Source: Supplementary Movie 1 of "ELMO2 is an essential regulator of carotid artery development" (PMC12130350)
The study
The authors ask what ELMO2, a protein linked to Rac1 signalling and the actin cytoskeleton, does in blood vessels. They use mouse embryos lacking the gene and cultured human vascular smooth muscle cells in which ELMO2 is silenced with siRNA.

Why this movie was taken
It is part of the cell culture tests of functions that need active remodelling of the cytoskeleton. Human brain vascular smooth muscle cells, 96 h after siRNA treatment, were detached and seeded into wells coated with collagen I, then filmed live. Two panels side by side, labelled in the frames: siControl (left) and siELMO2 (right, ELMO2 silenced). The images are greyscale and look like transmitted light, with no fluorescent marker visible. One frame per minute; the file has 45 frames, so about 44 min. The delay between seeding and the first frame is not stated. No scale bar or clock is visible in the frames supplied.

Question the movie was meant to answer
How do the shape, outline and contact with the surface of control and ELMO2-silenced cells change over time after seeding, and do the two groups differ?

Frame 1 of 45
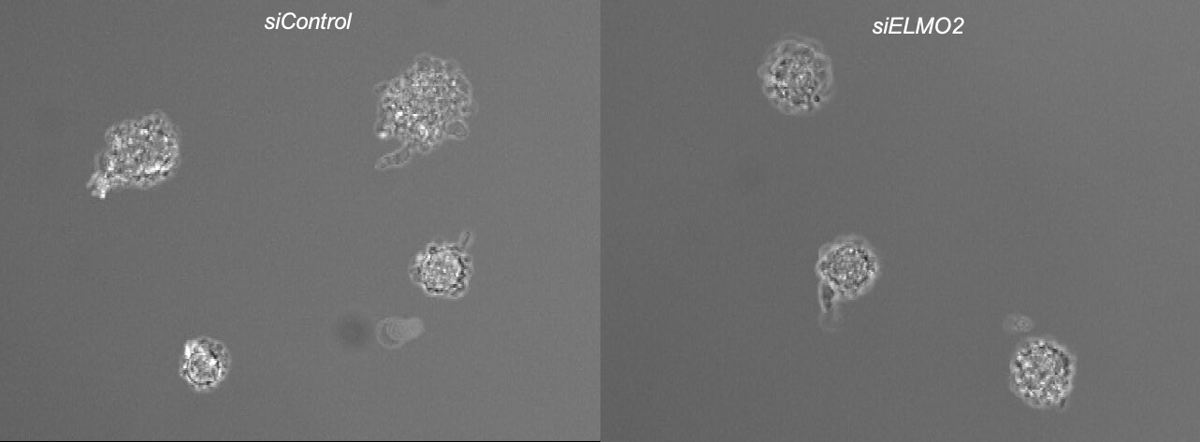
Vascular smooth muscle cells that have been detached lose their flat, elongated shape and must rebuild their hold on the substrate. In adherent cells generally, integrins (mainly α1β1 and α2β1 for collagen I) bind the coating and signal through FAK and Src. ELMO proteins work with DOCK-family exchange factors to activate Rac1, which drives Arp2/3-branched actin into a thin, advancing lamellipodium, while new adhesions anchor the edge and myosin II pulls on it. The experiment asks whether cells short of ELMO2 can still make this switch from sphere to spread sheet.

At this point, neither group has visibly spread. All four control and three ELMO2-silenced cells are compact and thick, with granular bodies and no broad, flat lamella around them. Their edges are scalloped by rounded bulges, most clearly in the largest control cell; these are probably blebs, where pressure from the contractile cortex pushes out membrane poorly held by actin. Several control cells and one silenced cell also carry a tail or finger-like extension, perhaps a chain of blebs or a retraction remnant from detachment. The groups therefore start in a similar state, although size varies between cells, and firm adhesion cannot be judged from one frame.

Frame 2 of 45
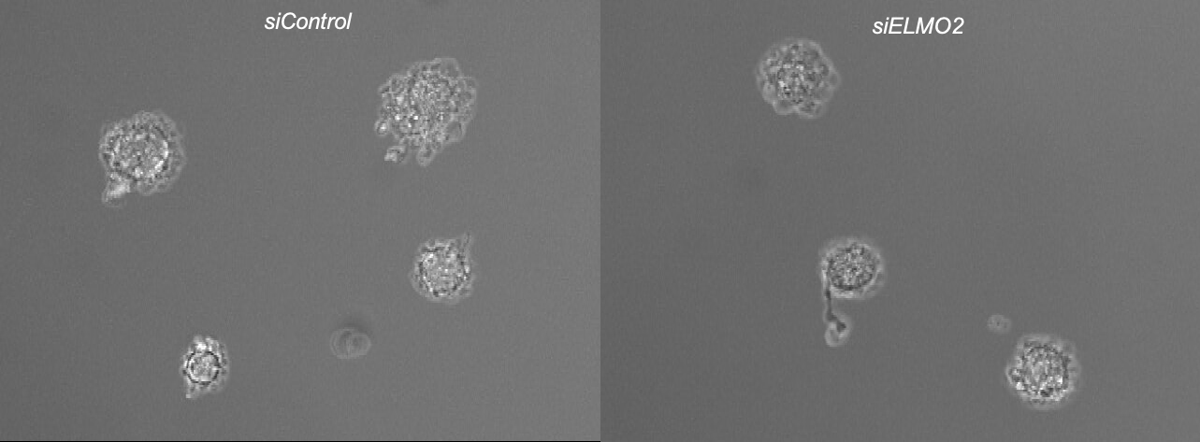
The cortex in both groups is still remodelling quickly, with no sustained spreading yet. Within one minute the scalloped edges of the control cells are redrawn: the largest cell loses its beaded tail and has short lobes there instead, while the smallest pushes out new bulges along one side. Turnover this fast fits blebbing, in which membrane lifts off the cortex and actomyosin then reassembles beneath it and pulls it back. It also suggests that the control tails are active protrusions rather than inert remnants of detachment.

The ELMO2-silenced cells are active too. One has larger lobes at its margin, and another's tail has thinned to a stalk ending in a bulb, perhaps as cytoplasm moved toward the tip.

A pale fringe is now clearer around the upper-left control cell and two silenced cells. This could be early flattening, but overlapping blebs or a focus shift could look the same, so it does not yet separate the groups.

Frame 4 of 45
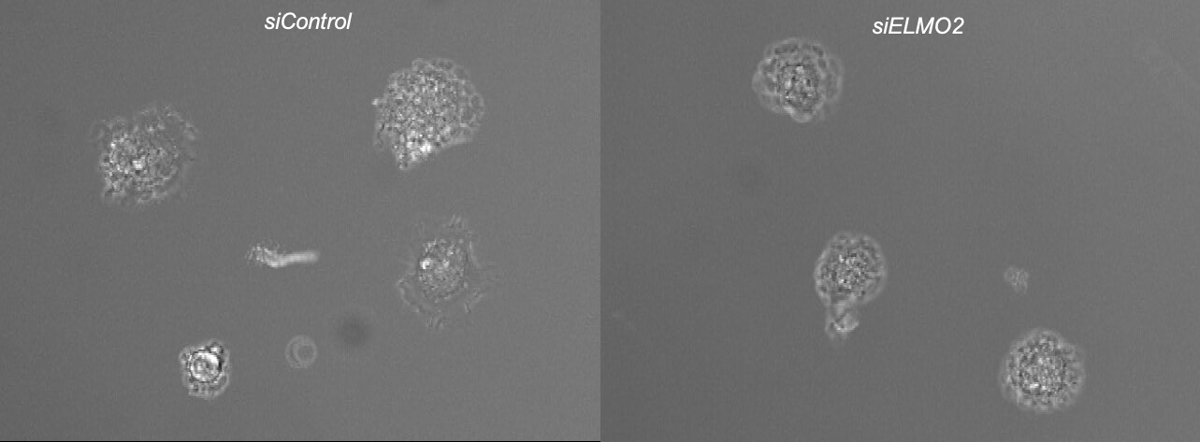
Spreading has now begun in the control cells, unevenly. The control cell at mid-right goes from a compact body to one ringed by a thin, almost transparent skirt with a ruffled edge, with faint patches appearing first and an uneven, nearly complete sheet a minute later. Its granular organelles stay central, so the new area is probably lamellipodium: Rac1- and Arp2/3-driven actin that excludes organelles, its edge folding up as ruffles where it is not yet anchored. The upper-left control cell has a similar irregular fringe. The largest replaces its lower lobes with a straighter margin, perhaps held taut between attachment points, while the smallest remains compact and blebby.

The ELMO2-silenced cells widen only modestly, keeping rounded, lobed rims without a comparable thin sheet. One stalk has shortened, bringing its bulb against the cell body, so contractility appears intact. The difference could reflect weaker Rac1 activation, but with so few cells, delayed attachment could explain it too.

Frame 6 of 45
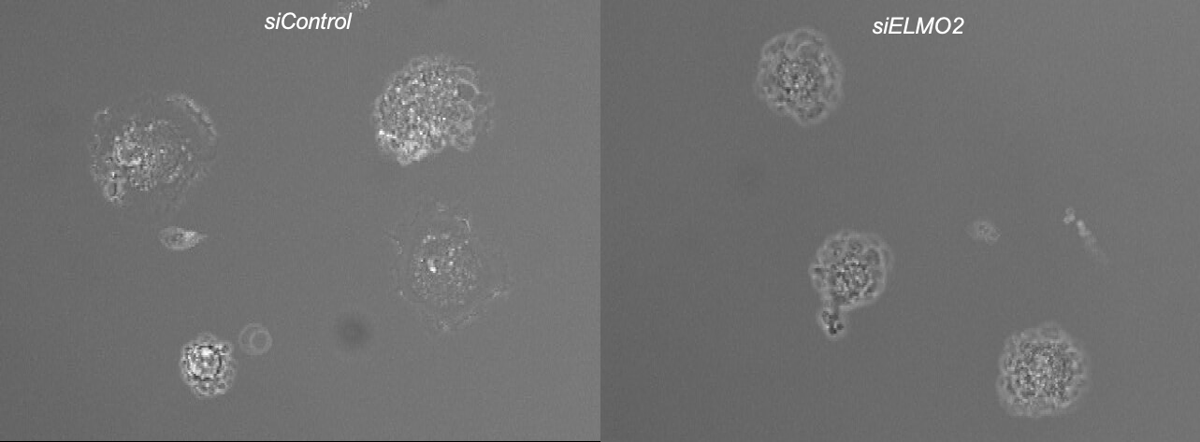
Two control cells have moved from starting to spread to spreading quickly, and they are thinning as they widen. In the upper-left cell, the irregular fringe becomes a nearly transparent sheet around most of the body, with a long ridge along its outer edge. This ridge is probably a ruffle, where actin assembly outpaces anchorage and the edge lifts. The mid-right cell's sheet extends further while its body loses contrast and its granules scatter, as expected if the cell's depth is being flattened into area. The upper-left cell keeps a bleb on one side, so blebbing and lamellipodial growth can coexist.

The largest control cell instead inflates big, smooth-edged blebs, and its straight margin breaks into lobes, so my earlier idea of a taut, anchored edge is doubtful. The smallest remains blebby.

The ELMO2-silenced cells are widening too, but as thick, lobed bodies: the lower-right one gains most, very roughly 15% in two minutes, while another keeps its beaded bulb on a narrow neck. Their cortex is active without producing a thin sheet, which fits weak Rac1-driven protrusion, but two lagging controls mean delayed attachment is still possible.

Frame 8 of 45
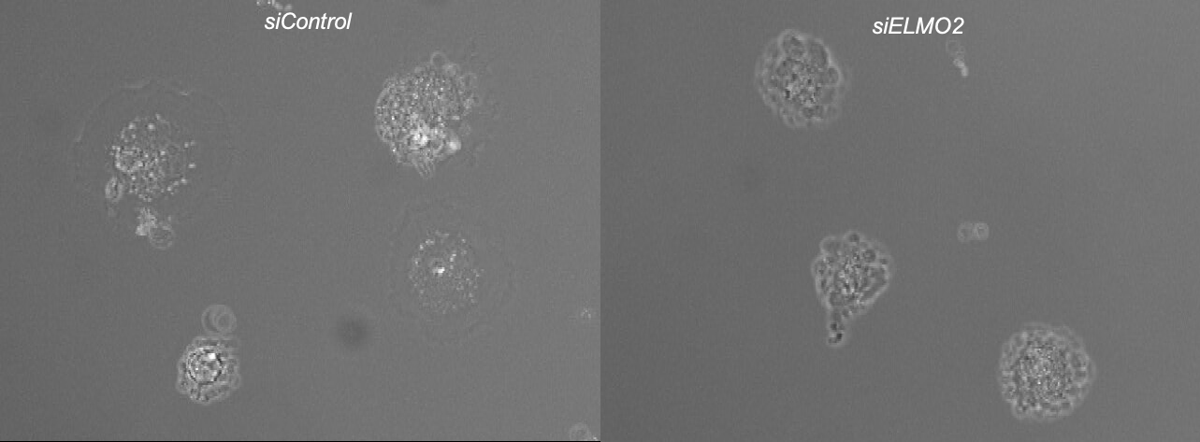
The two leading control cells have moved from ragged, ruffling growth to even spreading around the whole cell. The upper-left cell's long ridge breaks up within a minute, and by now both cells have a wide, nearly invisible sheet with a smooth, almost circular rim. Ruffles probably give way when new adhesions hold the edge down, so actin assembly pushes it outward instead of folding it up. Their granules remain central, keeping the sheet organelle-poor.

The largest control cell is probably starting the same switch on one side: its big blebs spread outward, then shrink to small lobes with a faint fringe beyond them, while short finger-like projections appear at its lower edge. Blebbing there seems to precede lamellipodial growth. The smallest control widens only slightly.

The ELMO2-silenced cells keep thick, lobed bodies without a sheet. One tail draws in and then lengthens again, so their cortex remains dynamic. A third control is now apparently starting while no silenced cell has, which widens the gap between groups. The gap alone cannot say whether silenced cells push weakly, grip the collagen late, or both.

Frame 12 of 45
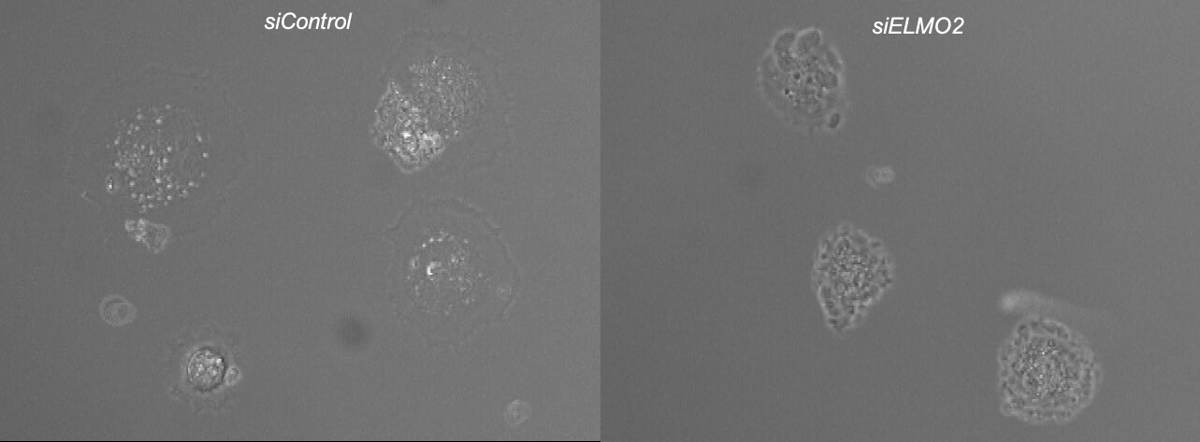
All four control cells have now begun spreading, including the one that lagged longest. The smallest control's blebs broaden into flattened, irregular lobes, then give way to a faint, thin fringe around a sharply bounded round centre, with one bleb persisting at its side. As in the largest control, blebbing comes before the sheet, probably as Rac1-driven actin assembly takes over from pressure-driven protrusion. The largest cell is flattening asymmetrically: its granules spread into a thinning half bordered by a broad sheet, while the opposite side stays thick.

The upper-left control's granules disperse further as it flattens. The mid-right cell's rim turns wavy and ridged again, so its smooth phase was brief and its anchorage probably fluctuates.

The ELMO2-silenced cells still lack broad sheets, although the lower-right one keeps widening slowly behind a lobed rim. One draws its tail into its body, and another inflates large blebs, with a narrow, smoother margin opposite that may be early flattening. Contractility thus persists while spreading lags. Weak protrusion and weak adhesion are hard to separate here: in epithelial cells, inhibiting Arp2/3 alone also impaired attachment, spreading and the assembly of new adhesions (PMC4072770).

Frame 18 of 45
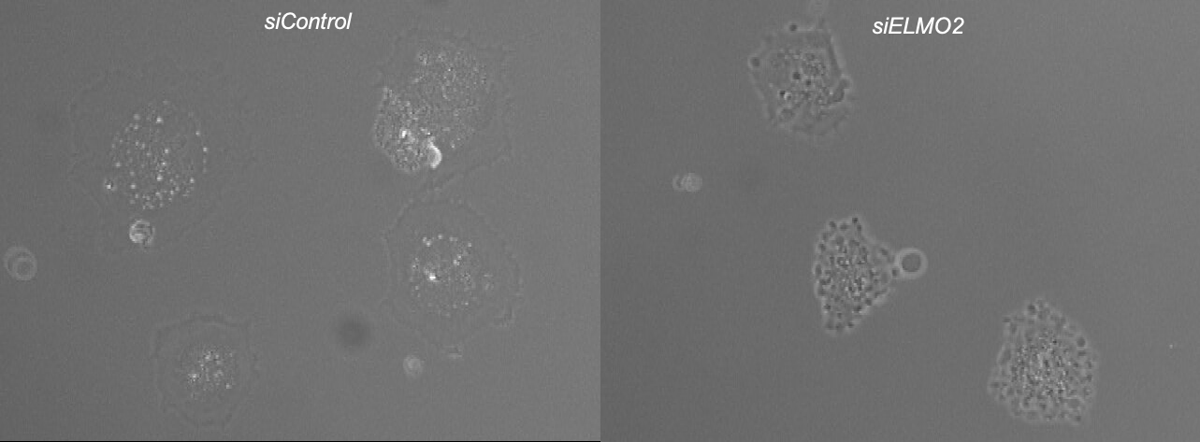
The control cells have now all built thin sheets, although one is only half converted, and the latest starter shows how fast the switch can be. Within about two minutes the smallest control loses its sharply bounded, domed centre and its bleb, and a thin sheet, angular by now, surrounds a small granule cluster, probably as lamellipodial actin takes over once adhesion is sufficient. The two leaders now gain little area, while the largest keeps a thick half, with a bright fold or bleb at its edge, beside its broad sheet.

The ELMO2-silenced cells are starting to flatten without making such sheets. The upper one gains roughly a fifth in area as its granules spread apart and a thin, faint margin grows along its lower side, supporting the early flattening I suspected; large blebs still come and go over its upper part. The other two become angular but remain thick and studded with small, dark bulges, probably blebs. Their corners and straight sides suggest anchorage under tension, so complete failure to attach is unlikely, though adhesion may still be slow or weak. The ring-shaped body touching the middle cell drifted in from the medium, so the cell did not bud it off.

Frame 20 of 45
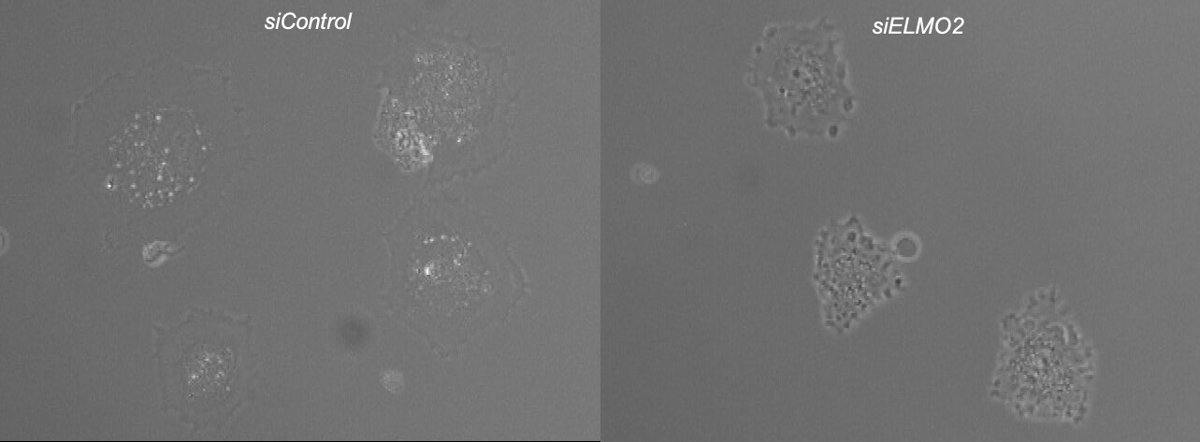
The control cells are now reworking their edges more than gaining area. The upper-left cell's outline turns irregular and ridged, and the mid-right cell's outer side moves out slightly while its rim shows a double line, probably a ruffle: actin assembly continues, but part of the edge is not held down. The largest cell loses the bright fold beside its thick half within a minute, so that was probably a bleb or membrane fold being retracted, and the thick region still lags.

The ELMO2-silenced cells remain in a blebbing mode. The upper one loses its straight side within a minute, replacing it with dark bulges separated by shallow concave stretches, so that side was not yet a stable anchored margin. Its centre nevertheless stays flattened. The lower-right cell inflates lobes and then extends them on one side, while the middle cell keeps its straight flank and corner, consistent with some lasting attachment. Their membrane moves readily without building a broad sheet, which fits weak Rac1-driven protrusion, although unstable adhesion could contribute.

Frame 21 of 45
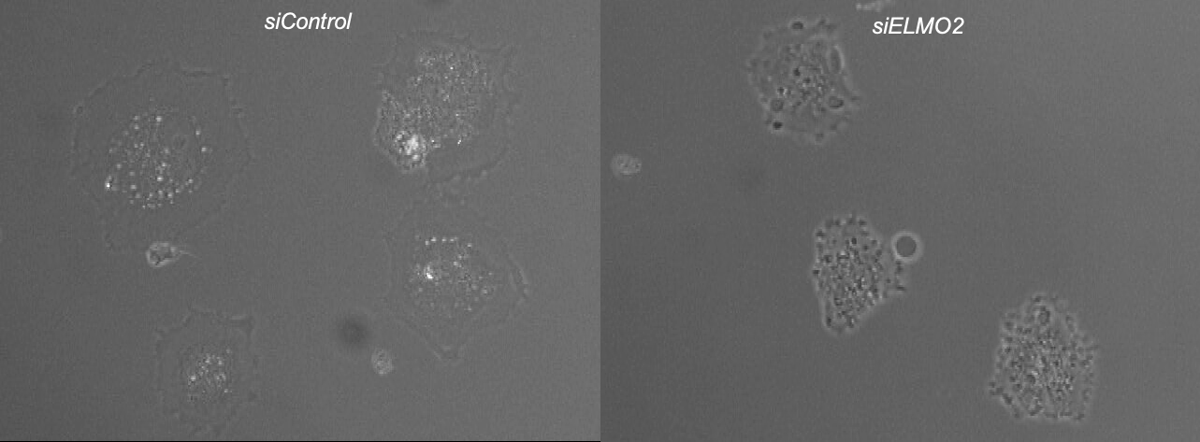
The largest control cell is bringing its lagging side into the spread state gradually. Its thick, textured region has been shrinking for several minutes and loses only a little more in this one; what changes is that its brightest part rounds up into a compact clump. Adhesion and actin-driven protrusion are probably advancing beneath that side and drawing its stored depth into area, while the clump may be raised or folded membrane. The whole field is darker and more contrasted for this minute, so the clump's brightness is not evidence of thickening. The other controls keep their area, with slightly more angular, ridged outlines and a pointed corner on the mid-right cell, consistent with tension between anchored points.

The ELMO2-silenced cells keep cycling their blebs with little net spreading. The upper cell loses the dark bulges along its lower and outer margin while rounded ones appear elsewhere, and the lower-right cell pulls in its uppermost lobe. The middle cell keeps its straight flank. Retraction of blebs suggests that contractile cortex still re-forms beneath them, so the cells are not generally inactive; what is missing is lasting outward movement of the edge, whether from weak protrusion or weak anchorage.

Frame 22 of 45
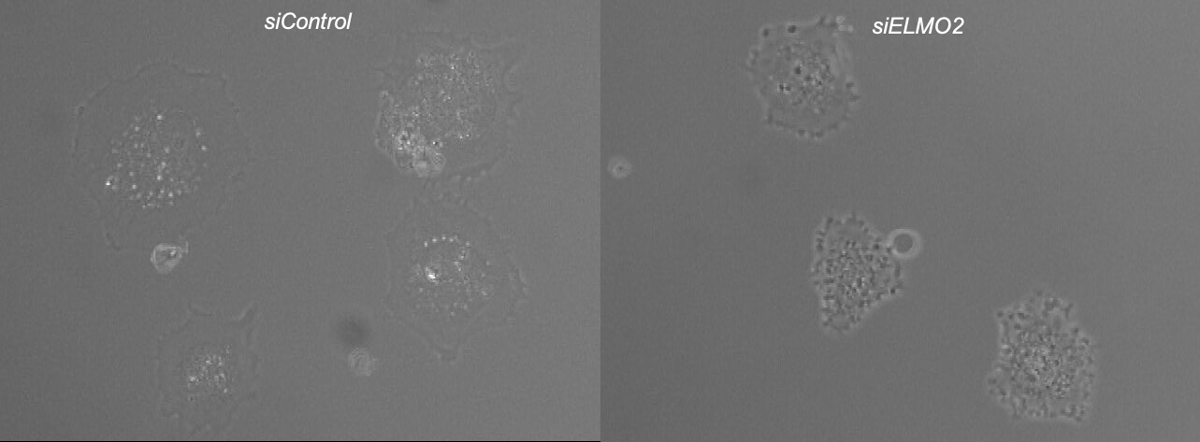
The largest control cell keeps pushing out membrane from the one region that has not flattened. Within a minute the compact bright clump opens into a paler, smooth-edged bulge that swells over the neighbouring thin sheet. This is probably a bleb filling where the cortex is still contractile and weakly bound to membrane, though part of the paling comes from the field returning to its usual brightness. The same cell's outer edge has become more jagged, with small points, and the smallest control has a sharper corner. Both fit an edge pulled back between adhesions, with little net gain in area. In the mid-right control, granules keep an arc around a smooth zone, probably the nucleus.

Among the ELMO2-silenced cells, the upper one loses several large, dark bulges and shows a thinner margin around more central granules, so silencing probably slows flattening rather than abolishing it. The other two remain thick and studded with bulges.

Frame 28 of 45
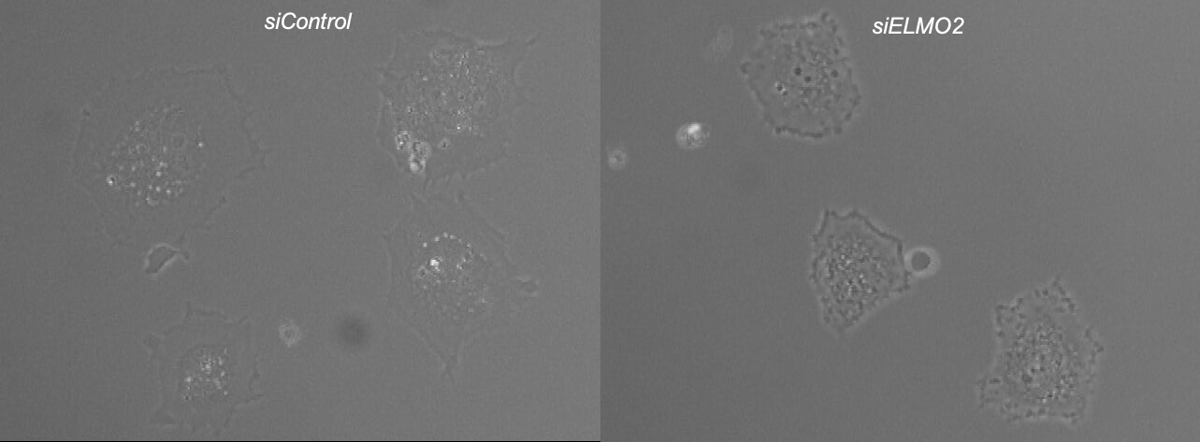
The ELMO2-silenced cells are moving from bleb-covered margins to anchored ones, more than ten minutes after most of the controls made sheets. The middle cell shows it best: the separate dark bulges along its upper side and flank give way, over about four minutes, to a continuous edge of shallow concave arcs between corners, with a narrow granule-poor margin behind it. Such arcs suggest cortical actin under myosin tension between adhesions. The upper cell's lower edge alternates between beads and a smooth line, so its switch is less stable. The lower-right cell keeps a beaded rim, but its granules thin out around a clearer central region as it flattens. The cells are still widening, the upper and lower-right ones by very roughly a tenth in these six minutes, so spreading is slowed rather than blocked. In fibroblasts, complete loss of Rac removed lamellipodia yet still let cells spread between peripheral attachment points joined by actin bundles, without noticeable blebbing (PMC3817791). Weak Rac1-driven protrusion could therefore account for these arcs more readily than for the blebs.

The controls hold their area while becoming more angular. The mid-right cell draws out pointed corners, probably as tension concentrates at fewer adhesions. The largest cell's bulge shrinks and re-forms before leaving a smaller raised cluster, consistent with repeated blebbing there.

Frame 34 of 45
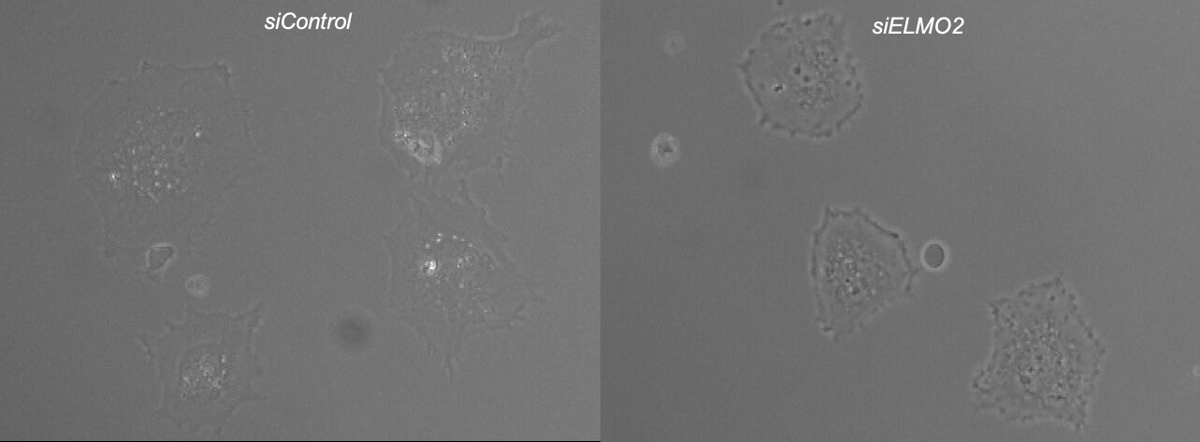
The control cells have passed from all-round spreading to shaping themselves. The largest draws its upper outer corner into a broad, blunt extension within about three minutes, while its raised, probably blebbing cluster persists at the opposite end. This could be the start of a front-rear axis, with actin assembly concentrated at one corner and contractility at the other, though it may not last. The other controls gain little area. The upper-left cell has a straighter side between corners and the smallest a sharper point, consistent with tension between adhesions, while the mid-right cell loses its side projection, so not every point is stably held.

The ELMO2-silenced cells continue their slower flattening and, unlike most controls, still gain ground: the lower-right cell grows by roughly an eighth in six minutes. The middle cell's granule-poor margin widens along its upper side, the upper cell's granules leave a broader clear edge, and the lower-right cell trades part of its beaded rim for straighter sides and a pointed lower corner. They can therefore anchor, thin and advance, but still lack the controls' broad, nearly transparent sheets, which rules against absent adhesion and fits a slower version of either protrusion or anchorage.

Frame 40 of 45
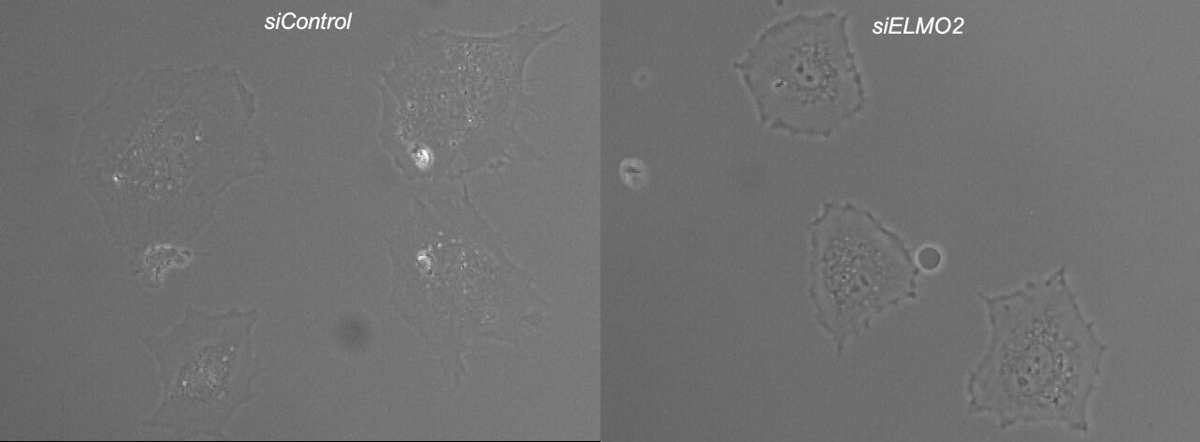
The ELMO2-silenced cells are now completing the change from beaded, probably blebbing margins to anchored, polygonal ones. The upper cell loses most of its rim bulges over about four minutes, leaving smooth shallow arcs between corners and a wide granule-poor margin. The lower-right cell follows with concave sides between sharper corners, while its granules gather around a clearer centre, probably the nucleus. The middle cell draws out a pointed lower tip. Membrane now seems better held to a cortex tensioned between adhesions. The upper cell has nearly stopped widening, but the lower-right and middle cells still advance by about 6-8%, so anchorage and spreading are late in these cells rather than finished at a small size. Weak Rac1-driven protrusion would slow them in this way, and so would slow adhesion.

The controls remain fainter, with little change in area. The largest cell's blunt extension narrows to a tapered point, which looks more like an edge under tension than the emerging leading front I suggested; its raised cluster keeps changing shape. The upper-left cell's cornered edge becomes rounder, with a late ridge that may be a ruffle, so protrusion has not stopped.

